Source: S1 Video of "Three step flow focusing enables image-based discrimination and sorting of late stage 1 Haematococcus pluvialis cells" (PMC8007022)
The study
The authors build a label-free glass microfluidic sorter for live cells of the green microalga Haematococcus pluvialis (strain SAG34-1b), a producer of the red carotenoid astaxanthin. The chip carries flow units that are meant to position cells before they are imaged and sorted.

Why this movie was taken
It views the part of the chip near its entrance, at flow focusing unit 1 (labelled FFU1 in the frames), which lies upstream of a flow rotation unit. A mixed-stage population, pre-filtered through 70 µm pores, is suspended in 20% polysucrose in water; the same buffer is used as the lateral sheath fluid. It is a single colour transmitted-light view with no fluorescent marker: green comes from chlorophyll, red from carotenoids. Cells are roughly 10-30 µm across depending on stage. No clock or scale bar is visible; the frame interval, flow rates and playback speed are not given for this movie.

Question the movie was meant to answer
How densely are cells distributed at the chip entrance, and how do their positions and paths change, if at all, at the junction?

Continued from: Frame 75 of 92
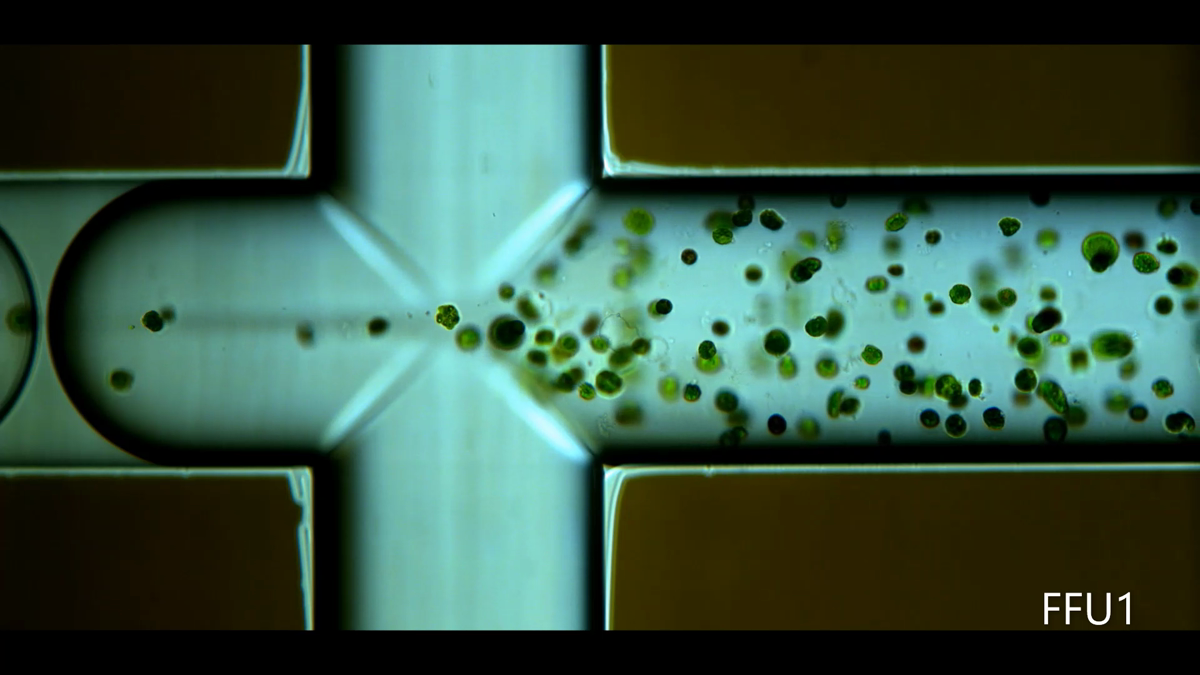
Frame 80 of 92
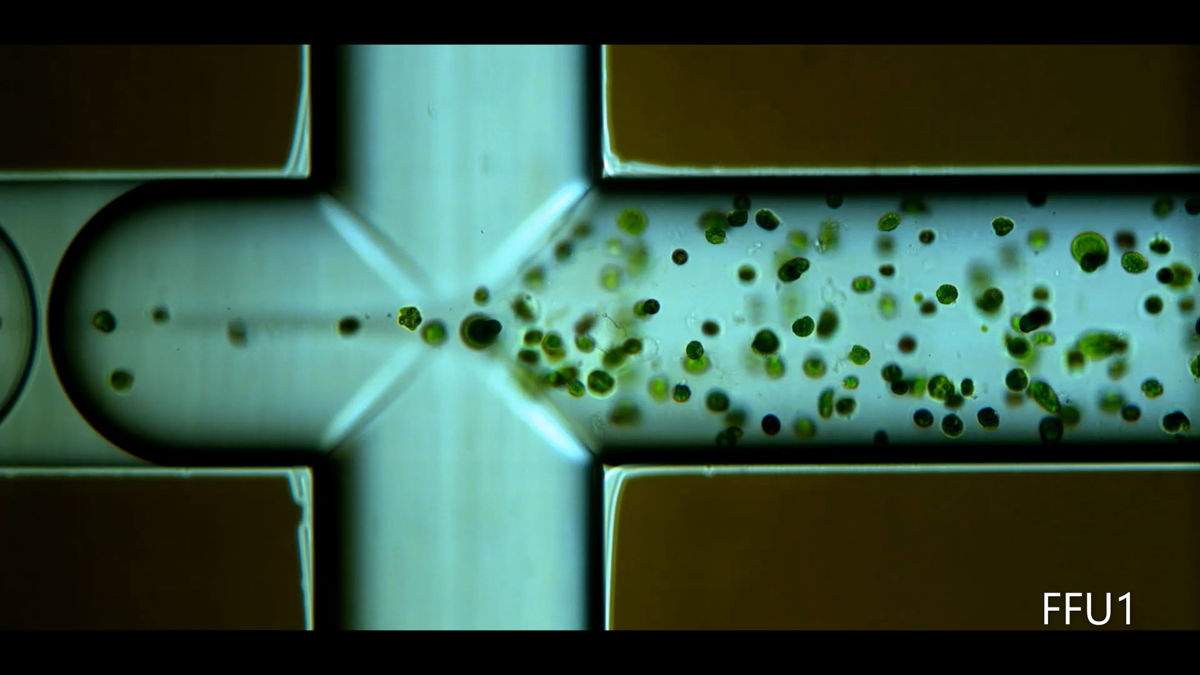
The junction has now delivered the bound cluster intact onto the focused path. Its units keep their rosette through the fastest part of the constriction, further support for a sporangium or tight cluster. It travels over three times as far as the inlet cells and slightly gains on the dark green cell ahead. The green cell behind is still bending toward the midline and keeps nearly the same pace.

The broad dark body and the small, sharp one over it are now easier to tell apart, as the small one shifts toward the trailing edge. These are probably cells at different depths sliding apart.

Downstream, the blurred reddish cell still covers over twice its former partner's distance. The dark green cell leaves the slow small one well behind, and that cell still creeps no faster than the inlet cells. The lateral line therefore stays narrow while spacing keeps changing, as expected if focusing leaves depth uncontrolled.

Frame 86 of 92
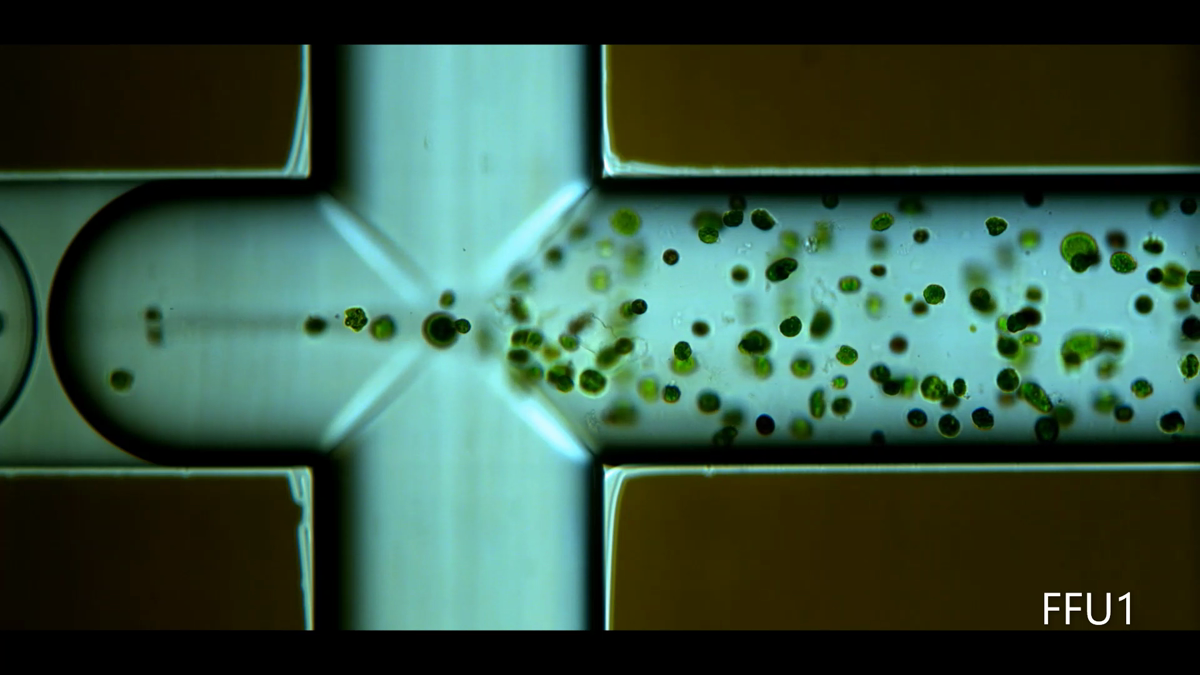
The focused stream now brings the blurred reddish cell level with the slow small one: it covers more than ten times that cell's distance and again over twice its former partner's. They sit side by side, about one cell diameter apart, so the line is narrow but not strictly single file. The slow cell still only matches inlet pace, which fits drag near the floor or roof. The leading dark green cell crosses the rounded end with a brief burst of speed.

The bound cluster keeps its rosette beyond the constriction and clearly gains on the dark green cell ahead, so its large size does not hold it back. The green cell behind keeps nearly the same pace.

Behind them, the broad dark body edges ahead of the small, sharp green cell at its trailing side, supporting two overlapping cells, though they are not yet fully apart. A blurred cell emerges from the crowd behind and bends toward the midline. Inlet cells move on at unequal speeds, sharp ones gaining on blurred ones.

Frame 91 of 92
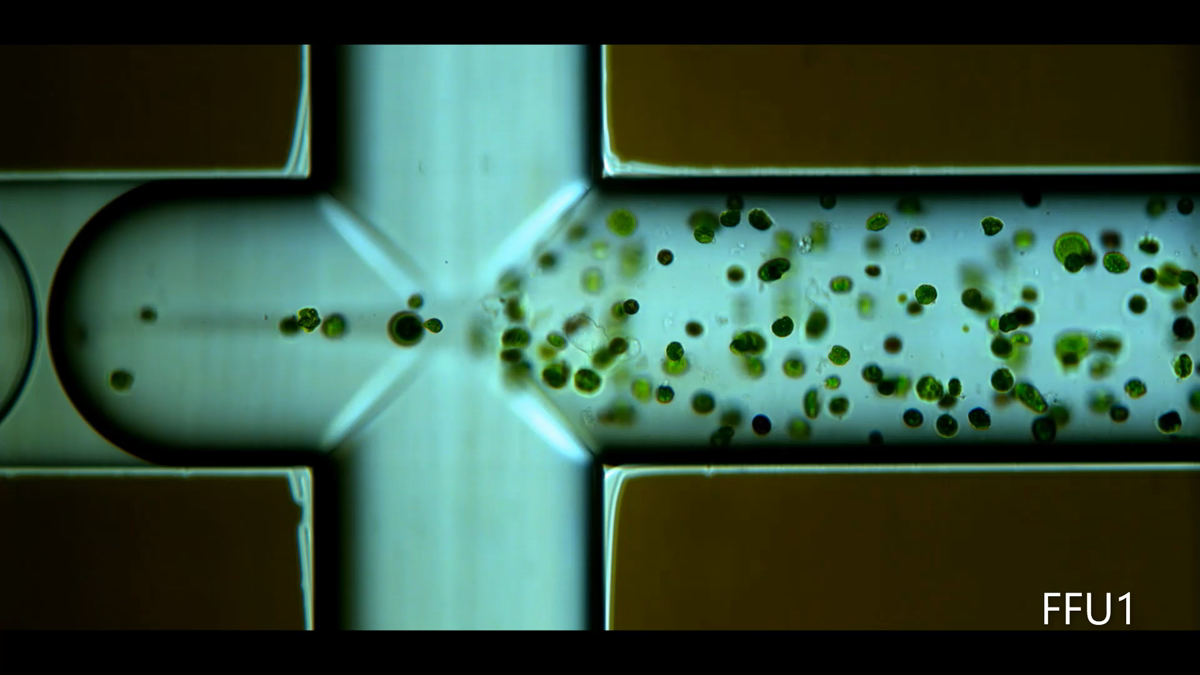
The flow keeps drawing cells from a crowded, full-width inlet into a narrow path at the junction, but still does not set their spacing. The bound cluster and the green cell behind it travel nearly twice as far as the dark green cell ahead. The cluster, its rosette intact, closes that gap to near contact, so a sporangium or tight clump and a separate cell could reach the next unit almost together.

The blurred reddish cell now covers nearly three times its former partner's distance, passes the stuck cell without touching it and fades into the rounded end. The slow small cell still keeps inlet pace.

At the constriction, the broad dark body edges ahead of the small, sharp green cell, though they still touch, while another small cell beside them is drawn inward. The blurred cell behind advances little faster than inlet cells even in this fast region, probably because it lies near the floor or roof. This again fits lateral focusing with depth uncontrolled.

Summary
Laminar flow carries mixed-stage *H. pluvialis* passively to a cross, where sheath buffer from both sides presses the sample stream toward the midline. Times are frame numbers, as no clock is shown. Throughout (frames 1–91), inlet cells fill almost the whole width, lie in and out of focus, and slide slowly past one another, the fastest moving about three times as far as the slowest. Their pace is unsteady: it drops to about 60% around 25–34, then roughly triples by 70–88, while cells past the cross do not follow these swings. At the constriction, paths bend inward and most cells accelerate, leaving in a narrow line. A dark group in this line merges in projection around 18–20 and breaks apart by 36. By 59, a carotenoid-rich cell and its green partner have overtaken a creeping dark cell. Two cells enter side by side at 59 and separate by 69. Such unequal speeds probably reflect different depths. A bound cluster crosses whole at 75–80 and nearly touches the cell ahead at 91. One off-axis cell never moves and is probably stuck to the glass.

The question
The movie answers this partly. Cells at the entrance are crowded: roughly eighty to a hundred are visible in the inlet at once, spread across its width and many depths, often overlapping (frames 1, 24, 53, 75, 91). The junction clearly changes their paths: their centres converge into about a tenth of the channel width and most cells speed up, leaving far fewer in view beyond it. Lateral focusing is therefore well supported. Spacing remains irregular, with overtaking (53–59), side-by-side entry (59) and near contact (91), so cells are not delivered strictly one by one. Depth is inferred only from blur, overlap and speed, but a similar chip's first unit forms a vertical sheet that is rotated later, and its authors report that clustering of this alga at high concentration disturbs that rotation (PMC8879709). Without a scale, frame interval or flow rates, true concentration, velocity and focusing width cannot be measured.

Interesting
1. A lobed, chlorophyll-rich rosette, visible from about 24, stays intact through the constriction (69–91). It could be a sporangium with unreleased daughter cells, or a tight clump. I am confident it is bound, but only moderately confident it is a sporangium. Wall staining, nuclear staining and culture of the isolated body would test this.

2. A large, pale green body travels with a small, dense one over its edge from frame 1 to 91, while a brown cell that it overtakes passes right behind both. The dense one shifts back only slightly. It could be a retained or attached cell turning with its partner, or two cells at nearly the same speed. My confidence is low, because they never reach the strong flow. Confocal sectioning with wall and membrane dyes would distinguish these.

3. One small, brownish cell lags on the fast path, apparently from 1 to 91 although hidden around 17–31. It gradually slows, from over twice the typical inlet pace to about that pace, even as the inlet speeds up; pigment shows no consistent link with speed. It probably travels near the floor or roof, perhaps settling closer; weak adhesion could contribute. I am moderately confident about wall proximity and unsure of its cause. Side-view tracking, density-matched beads and non-stick coatings would test this.

